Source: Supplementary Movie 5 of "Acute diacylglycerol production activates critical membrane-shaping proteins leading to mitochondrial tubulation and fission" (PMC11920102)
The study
The authors ask how the lipid make-up of the outer mitochondrial membrane, in particular phosphatidylinositol (PI) versus diacylglycerol (DAG), affects proteins that shape mitochondria. They work in live cells and with purified proteins on artificial membranes.

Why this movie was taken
It is a cell-free test of purified human Drp1, a dynamin-like GTPase involved in mitochondrial division. Arrays of lipid membrane tubes on passivated glass are filmed by fluorescence microscopy while Drp1 with GTP is flowed in. Two panels: left, tubes of 80% DOPC, 15% cardiolipin (CL) and 5% PI; right, the same but with 5% DAG in place of PI. White signal is the fluorescent lipid TR-DHPE (1%), which marks the membrane; Drp1 itself is not visible. Each panel is 20 µm wide. Labels give 0-90 s, a frame interval of 0.11 s, and 830 frames presented at 50 frames per second; the file supplied has fewer distinct frames. There is no running clock.

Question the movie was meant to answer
What happens to the membrane tubes over time after Drp1 and GTP are added, and does it depend on whether they contain PI or DAG?

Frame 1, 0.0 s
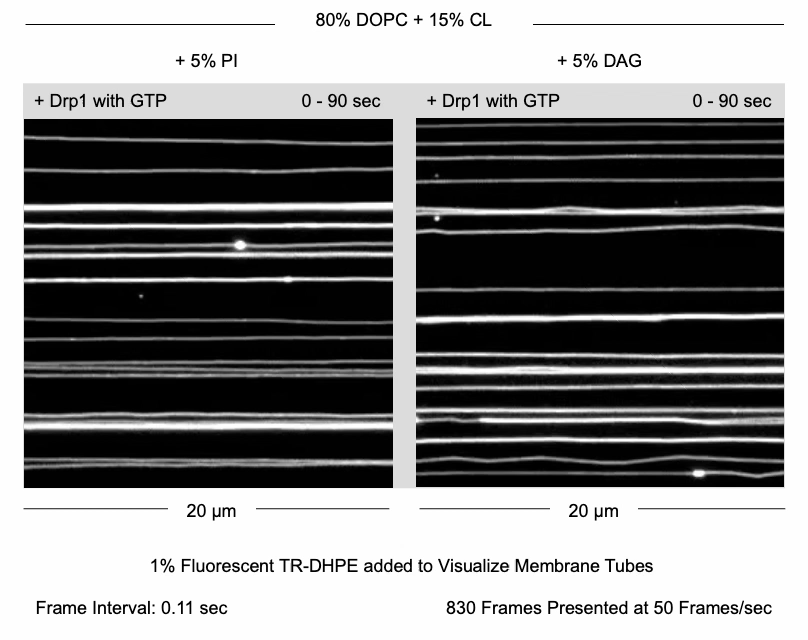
The system is a minimal version of mitochondrial division: fluid lipid bilayer tubes standing in for the outer membrane neck, and Drp1 as the only protein. In other work, Drp1 binds cardiolipin through its variable domain, self-assembles into helical collars around the tube, and uses GTP hydrolysis to constrict the membrane, sometimes as far as scission. Cardiolipin is 15% in both arrays, so the test is whether the minor lipid matters. PI adds negative charge and a bulky headgroup, whereas DAG is uncharged and cone-shaped, favouring negative curvature and packing defects; either property could alter Drp1 binding, assembly or the ease of breaking the bilayer.

At this start point both arrays are essentially uncut, with most tubes running continuously across the field and no clear gaps or regularly spaced constrictions. Because a tube narrower than the resolution limit shines according to its membrane area per length, the dimmer tubes are probably thinner, and the brightest are wider tubes or bundles, some visibly splitting into strands. Isolated bright knobs are probably local membrane bulges or attached vesicles. Some DAG tubes waver, suggesting slack, and one line steps abruptly in brightness, perhaps where tubes overlap or calibre changes. Drp1 is unlabelled, so its arrival can only be inferred from membrane remodelling.

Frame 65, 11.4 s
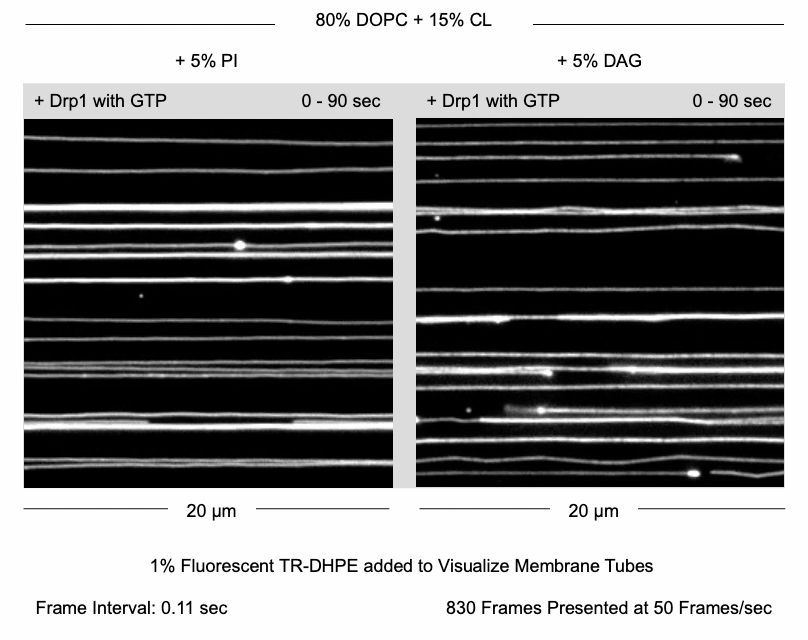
Drp1 is now probably severing membrane tubes, and more of the DAG array gives way. About five DAG sites change, against one clear gap in the PI array. Near its bulge, the lowest DAG tube opens a short gap by 2 s. By 5.7 s another tube has lost about 3 µm up to the panel edge, and its free end holds for several seconds before pulling back, leaving a small membrane remnant. By 11.4 s a thick line and a bundle have also opened, and a tube near the top has a bright, blunt end. Lipid gathering at ends fits recoil after scission, with surface attachments probably pausing it.

Before they part, some DAG tubes become faintly banded along their length from about 5-10 s, while PI tubes stay smooth. In other work, dimmer stretches under Drp1 mark constriction (PMC6286342), so Drp1 is probably already squeezing DAG tubes, although pearling is possible.

In the PI array, one strand of a bundle opens by 2 s, and the gap widens in small steps to nearly 8 µm by 8.4 s, then holds. Thin lines spanning some gaps are surviving strands or constricted tube not yet cut. Without a GTP-free control, spontaneous or flow-induced rupture remains possible.

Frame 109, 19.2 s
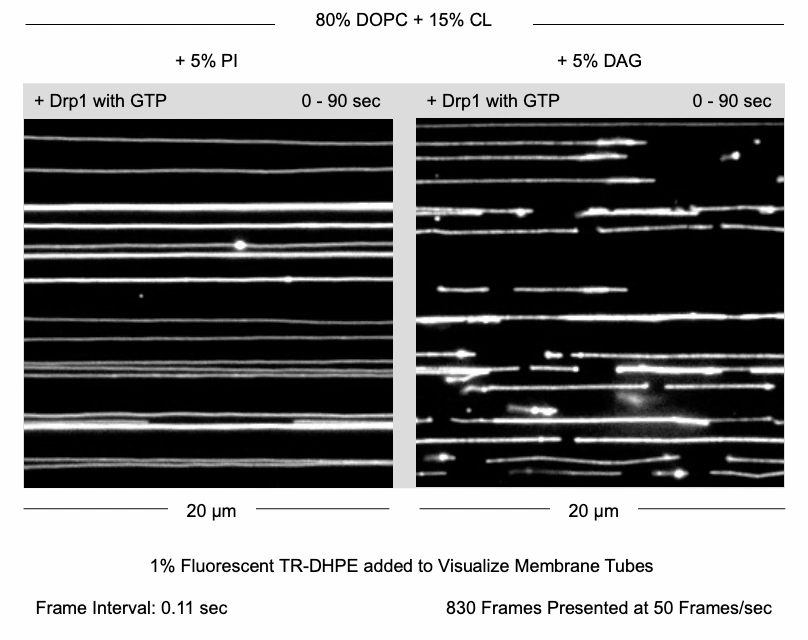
Scission has become widespread in the DAG array, while the PI array makes no new cuts and its single gap stays near 8 µm. By 19.2 s nearly every DAG tube is interrupted, apart from the top one and a thick line. Because equally dim PI tubes survive, calibre alone cannot explain the difference.

Banding deepens on uncut DAG stretches, to two or three times its starting strength in the clearest cases, but stays flat on PI tubes. Many Drp1 constrictions per tube probably come before the cuts.

DAG tubes break in two ways. Some open gaps of about 1 µm that then barely widen, as if the new ends are pinned to the glass or held by Drp1. Others lose 5-8 µm within about 0.2 s, as three upper tubes do by 16.5 s. Their bright, thickened ends show where recoiled lipid gathers, and such speed means the tubes were under tension. One loosened tube drifts out of focus and is gone by about 15 s.

One mid-array tube is cut again by 18 s, several seconds after losing one side. Repeated cutting favours local Drp1 action over a single tension-driven rupture. The surge suggests Drp1 assemblies reaching a working threshold, although DAG could also simply make the bilayer easier to break.

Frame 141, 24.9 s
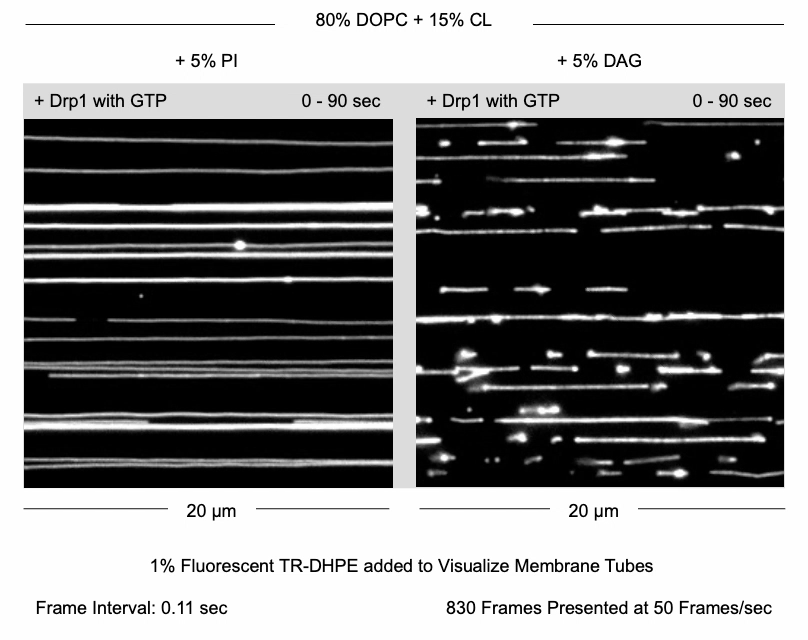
Drp1 is probably now cutting tubes in both arrays, so tubes with PI can be severed, only later than those with DAG. On a thin PI tube, one spot dims to about half the brightness of its surroundings for three to four seconds, and the tube parts exactly there at 24.4 s, opening nearly 2 µm by 24.9 s. In other work local dimming under Drp1 reflects constriction (PMC6286342), so this cut looks like squeezing followed by scission, not sudden rupture. The lowest strand of a bundle has lost about 1.4 µm up to the panel edge. A local thinning of about 3 µm in a thick PI line probably means that one strand within it has parted. The first PI gap still does not widen.

In the DAG array, repeated cutting turns long tubes into short pieces. The top tube parts between 21.2 and 22.1 s, as an already shortened mid-array tube loses about 2 µm from its middle, leaving three pieces. Another upper tube breaks near 24.9 s. Cuts within already free-ended segments further weaken simple tension rupture. Many pieces stay put, consistent with surface pinning or Drp1-held ends. The thick line stays continuous, perhaps because other strands bridge any cut strand.

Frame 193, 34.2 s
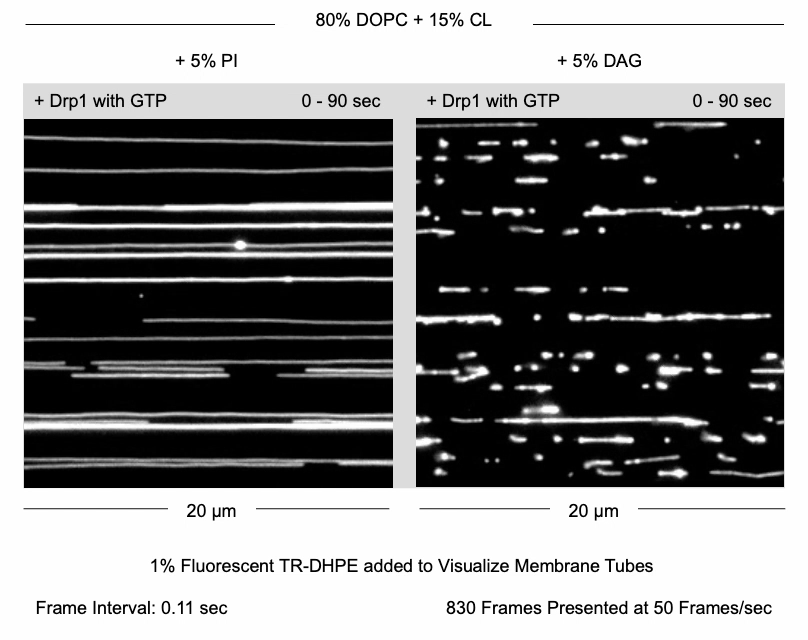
Drp1 is probably now reducing the DAG tubes to fragments, while the PI tubes lose single stretches and stay mostly long. The thick DAG line, continuous until now, opens by 27.9 s on both sides of a small remnant, so extra strands or calibre only delayed it. A long lower tube breaks into several pieces by 29.5 s, and an upper one parts again by 32.5 s. Many products are spots or stubs of a micrometre or two that stay in place, probably recoiled lipid pinned to the glass. The DAG field has fallen to about 60% of its starting brightness while the PI field is unchanged, so much cut membrane has probably left the surface. One line still keeps about 11 µm intact.

The PI array gains several cuts: all three strands of the mid-array bundle part, one at two sites, and a strand of the lowest bundle opens. The thin tube's gap widens in steps from both ends, to nearly 6 µm. Two shortening pieces grow brighter, and the lowest strand's middle piece keeps most of its lipid as it loses over 1 µm, so these ends are mainly retracting into the tube. Repeated cutting is therefore possible with PI, but sparser. Whether PI limits Drp1 or DAG helps it remains open.

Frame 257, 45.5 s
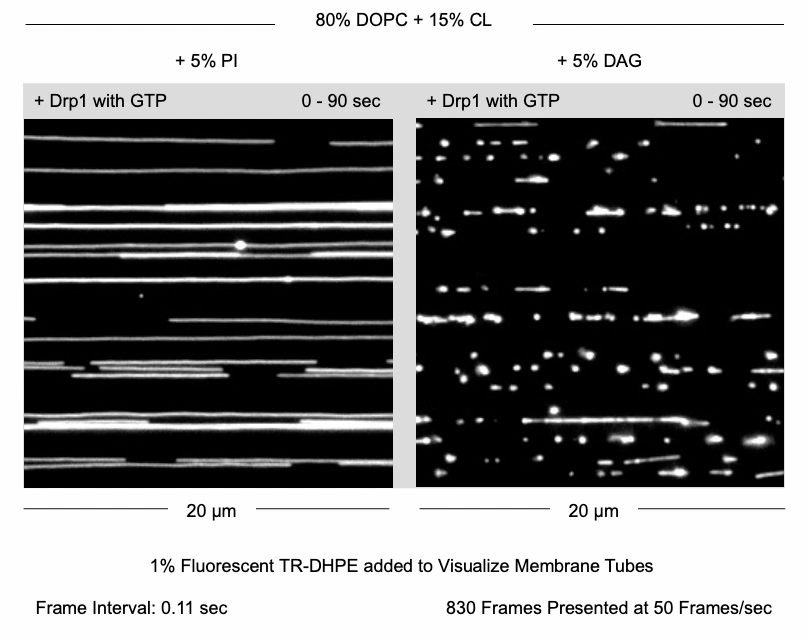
Drp1 is probably still cutting in both arrays, but in DAG it now works mostly on leftovers. Many DAG stubs shorten and round into spots, as expected if pinned pieces close into vesicle-like remnants, and the field keeps only about 40% of its starting brightness, so membrane is also leaving. One strand in an upper bundle becomes a row of beads within a few seconds and stays in place, suggesting closely spaced cuts, though pearling with connecting necks too thin to see is possible. The thick line's longer remnant is severed by 39.8 s, then opens about 2 µm by 41.8 s with lipid bunching at one new end. A lower segment still keeps about 10 µm.

PI tubes also lose ground. The previously intact top tube has parted by 37.9 s, and its gap widens to about 3 µm as only one end retreats. The thin tube's gap likewise grows from one end in small steps, to about 7 µm, and the remaining tube brightens. A mid-array strand, now cut at both ends, shortens from about 14 to 12.5 µm while its total lipid stays the same. Retraction into a wider tube therefore fits better than trimming. The line beneath the bulge and strands of three bundles also lose stretches, yet long segments persist.

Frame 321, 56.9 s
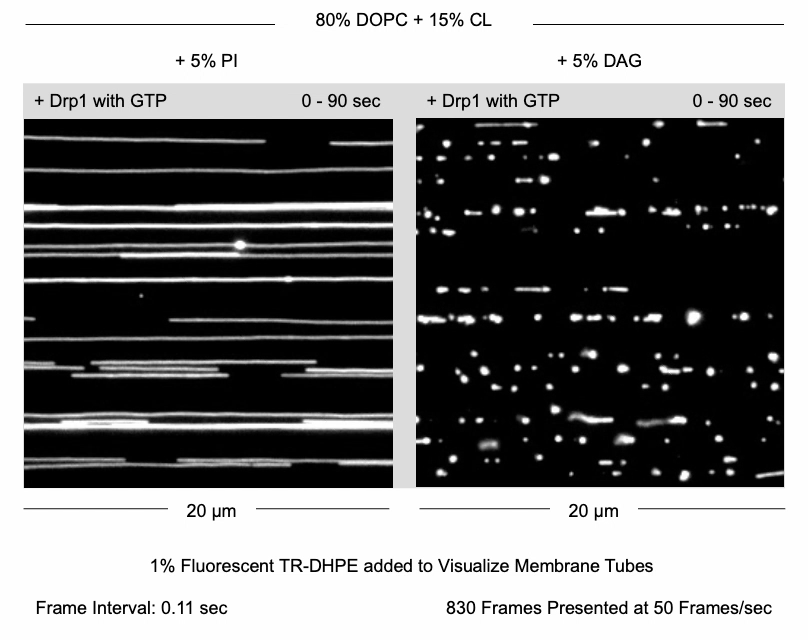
Drp1 is probably still dividing the last long DAG pieces, and the products round up as lipid closes into compact remnants. The 10 µm lower segment loses material at both ends by 51.2 s, then parts in the middle by 56.9 s, leaving two short pieces with blurred, loosened ends. A thick-line remnant separates from its bulge, which becomes a round body, and a neighbouring piece collapses to a spot. A 3 µm oblique segment vanishes between 53.2 and 55.0 s, leaving spots. About a third of the starting membrane brightness remains, so pieces are being lost from the glass as well as rounding up. Some 1-2 µm stubs hardly change, perhaps because they are firmly pinned or carry no active Drp1 assembly.

The PI array changes more slowly. One strand beneath the bulge loses about 4 µm by 51.2 s, and a few ends creep back: the top tube's gap grows only about 0.5 µm. The thin tube's gap stays near 7 µm and the tube stops brightening, as expected if its end is held at a surface contact and no more lipid is being drawn in. Several PI tubes remain uncut, so scission still lags well behind the DAG array.

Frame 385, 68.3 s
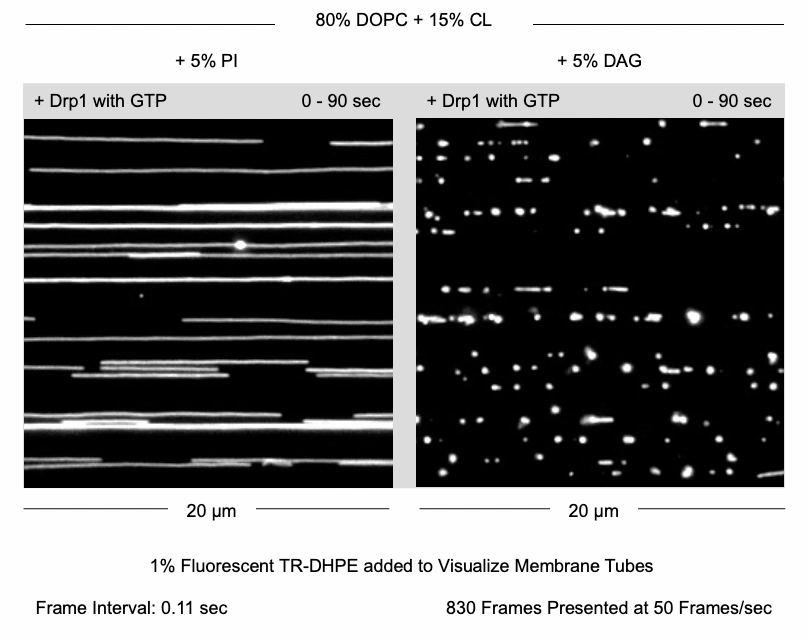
The DAG array has probably run short of long tube for Drp1 to cut, while the PI array is still losing membrane length. Loosened DAG ends compact into short, bright pieces by about 60 s, consistent with cut bilayer closing up. A bright knob beside one DAG stub abruptly shrinks to a small spot between 64.6 and 66.3 s, probably as a vesicle detaches. A bright cluster parts by 68.3 s, but many spots and a few 1-2 µm stubs hardly change.

In PI, a strand in the lower thick bundle opens by 62.6 s, and its gap reaches about 4 µm, mostly as one end retreats. A strand of the lowest bundle parts at about 61 s, leaving a 1.5 µm remnant. The cut comes at a spot that had been dim for at least ten seconds, as if a Drp1 constriction sat there long before it succeeded. A short end piece of a mid-array strand withdraws past the panel edge by 62.8 s, and the strand beneath the bulge loses over 2 µm by 68.3 s. The thin tube's gap, stalled near 7 µm, grows by roughly 0.7 µm, so its stall was a pause. Drp1 thus still cuts PI tubes, slowly, and several still cross the field.

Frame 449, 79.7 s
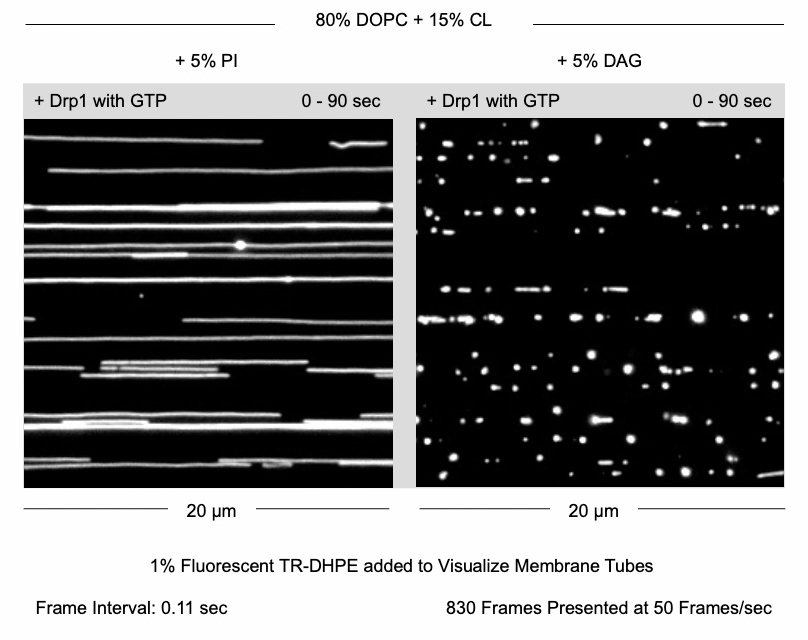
The DAG array has nearly reached an endpoint, while Drp1 is probably still working slowly on the PI tubes. One of the last 2 µm DAG segments breaks up between 70.3 and 72.0 s and rounds into spots, and a blurred knob compacts by about 74 s, as expected when loose bilayer closes into a vesicle-like remnant. Other stubs hardly change. Bead rows keep their spacing without merging, which favours separate, pinned pieces over pearls still exchanging lipid through hidden necks.

In PI, the short piece of the top tube buckles by 70.3 s and its far end is soon free: it has probably been cut there, releasing tension while surface contacts hold it. A mid-array strand loses nearly 3 µm between 70.3 and 74.0 s, showing that PI membrane can also retract quickly once freed. The second tube's free end retreats only about 1 µm, and a gap in the lowest bundle widens to about 7 µm. Several PI lines still cross the field, so scission with PI is slower than with DAG but not absent.

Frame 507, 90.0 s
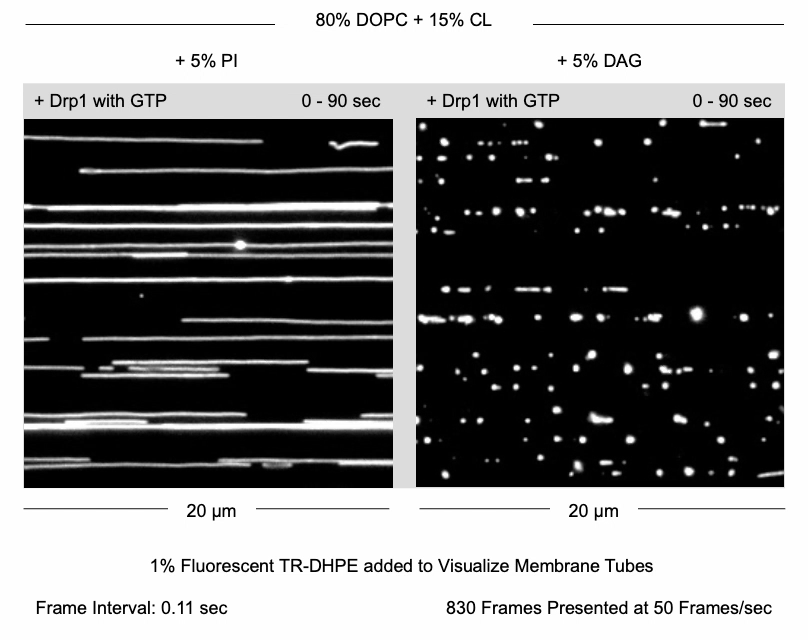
Drp1 probably keeps working on PI tubes to the end, while the DAG array is close to exhausted. A previously uncut PI tube parts by 83.1 s, and its gap reaches about 1.5 µm by 85 s, then grows only slightly. One mid-array strand dims to about 60% at one spot over several seconds and is cut there by 81.5 s, leaving a remnant under 1 µm. Local constriction before scission is the likely reading.

PI free ends retreat in steps: a lower strand loses about 0.6 µm, pauses, then loses about 1.2 µm by 88.2 s. The second tube's end stays still until 88.2 s, then jumps back about 1.7 µm and thickens. Lipid piling up at that end fits release from surface contacts and recoil better than trimming.

Among DAG remnants, one cluster resolves into separate spots and a few short pieces round up. By now about 80% of the traced line length survives with PI against about 20% with DAG. Scission with PI is thus slower and sparser, not absent. The movie cannot tell whether PI hinders Drp1 or DAG promotes breakage; a tube without either lipid would help, as would labelled Drp1.

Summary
The system tests Drp1 as a minimal division machine on cardiolipin-containing membrane tubes. In other work, Drp1 assembles around such tubes and uses GTP hydrolysis to constrict and sever them (PMC6286342); here only the membrane is visible, so its role is inferred. Both arrays start essentially uncut. By 11.4 s about five DAG sites have changed, against one clear PI gap, and uncut DAG tubes become banded along their length, probably from many small constrictions. By 19.2 s nearly every DAG tube is interrupted, some with thickened ends where recoiled lipid has gathered. Repeated cutting shortens the DAG pieces, and by 45.5 s most are spots or stubs, with one segment of about 10 µm left. That segment parts by 56.9 s, and after 68.3 s the remnants change little; under a third of the DAG membrane brightness is then left, so much of the membrane has probably left the glass. PI tubes gain further cuts from about 25 s, mostly sparse, some at spots that dimmed beforehand, and their gaps widen in steps as free ends retract. At 90 s about 80% of the traced PI line length remains, against about 20% with DAG. Breakage is therefore slower and sparser with PI than with DAG, but occurs in both.

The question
The movie answers the question clearly for what happens to the membrane, but only partly for why. With Drp1 and GTP, tubes of both compositions break, but those with DAG break sooner and more often. The 19.2 s frame shows the difference best: widespread DAG breaks against one PI gap. At 45.5 s DAG is mostly fragments while PI is still mostly long tubes, and 90.0 s confirms the contrast. The movie does not show whether PI inhibits Drp1, DAG promotes breakage, or both, because neither a tube lacking both lipids nor a no-GTP control is shown. Earlier work makes help from DAG plausible: without an adaptor protein, Drp1 needed at least 20% cardiolipin to cut tubes (PMC6286342), so 15% may be marginal unless another lipid assists. In the same work a GTPase-defective Drp1 cut poorly or not at all. This movie is also a single pair of fields with variable tube calibres.

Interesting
First, DAG breakage starts slowly and then surges between 11.4 and 19.2 s, as banding on uncut DAG tubes strengthens while PI tubes stay smooth. This could reflect cooperative Drp1 assembly, protein arrival, or pearling of softer tubes. I am moderately sure of the sequence but unsure of its cause. Labelled Drp1, a dose series and a flow tracer would separate these.

Second, the four isolated dim PI tubes are all interrupted by 90 s, while two isolated brighter lines stay continuous. In other work Drp1 fails to cut tubes wider than about 250 nm in radius (PMC6286342), so the bright lines may be too wide. Confidence is low to moderate: numbers are small, bundles can hide cuts, and one dim line bearing a bulge survives. Calibrating diameter from fluorescence and plotting it against time to first cut would test this.

Third, the two arrays handle cut membrane differently. A PI strand free at both ends shortens in steps yet keeps its lipid and brightens, so it retracts into a wider tube; DAG pieces lose most of their lipid from the field. Stepping suggests release from surface contacts one by one. I am fairly sure of the PI lipid balance in that strand, less sure where DAG lipid goes, because bright spots clip. Laser-cut tubes without Drp1, and collecting released vesicles, would help.

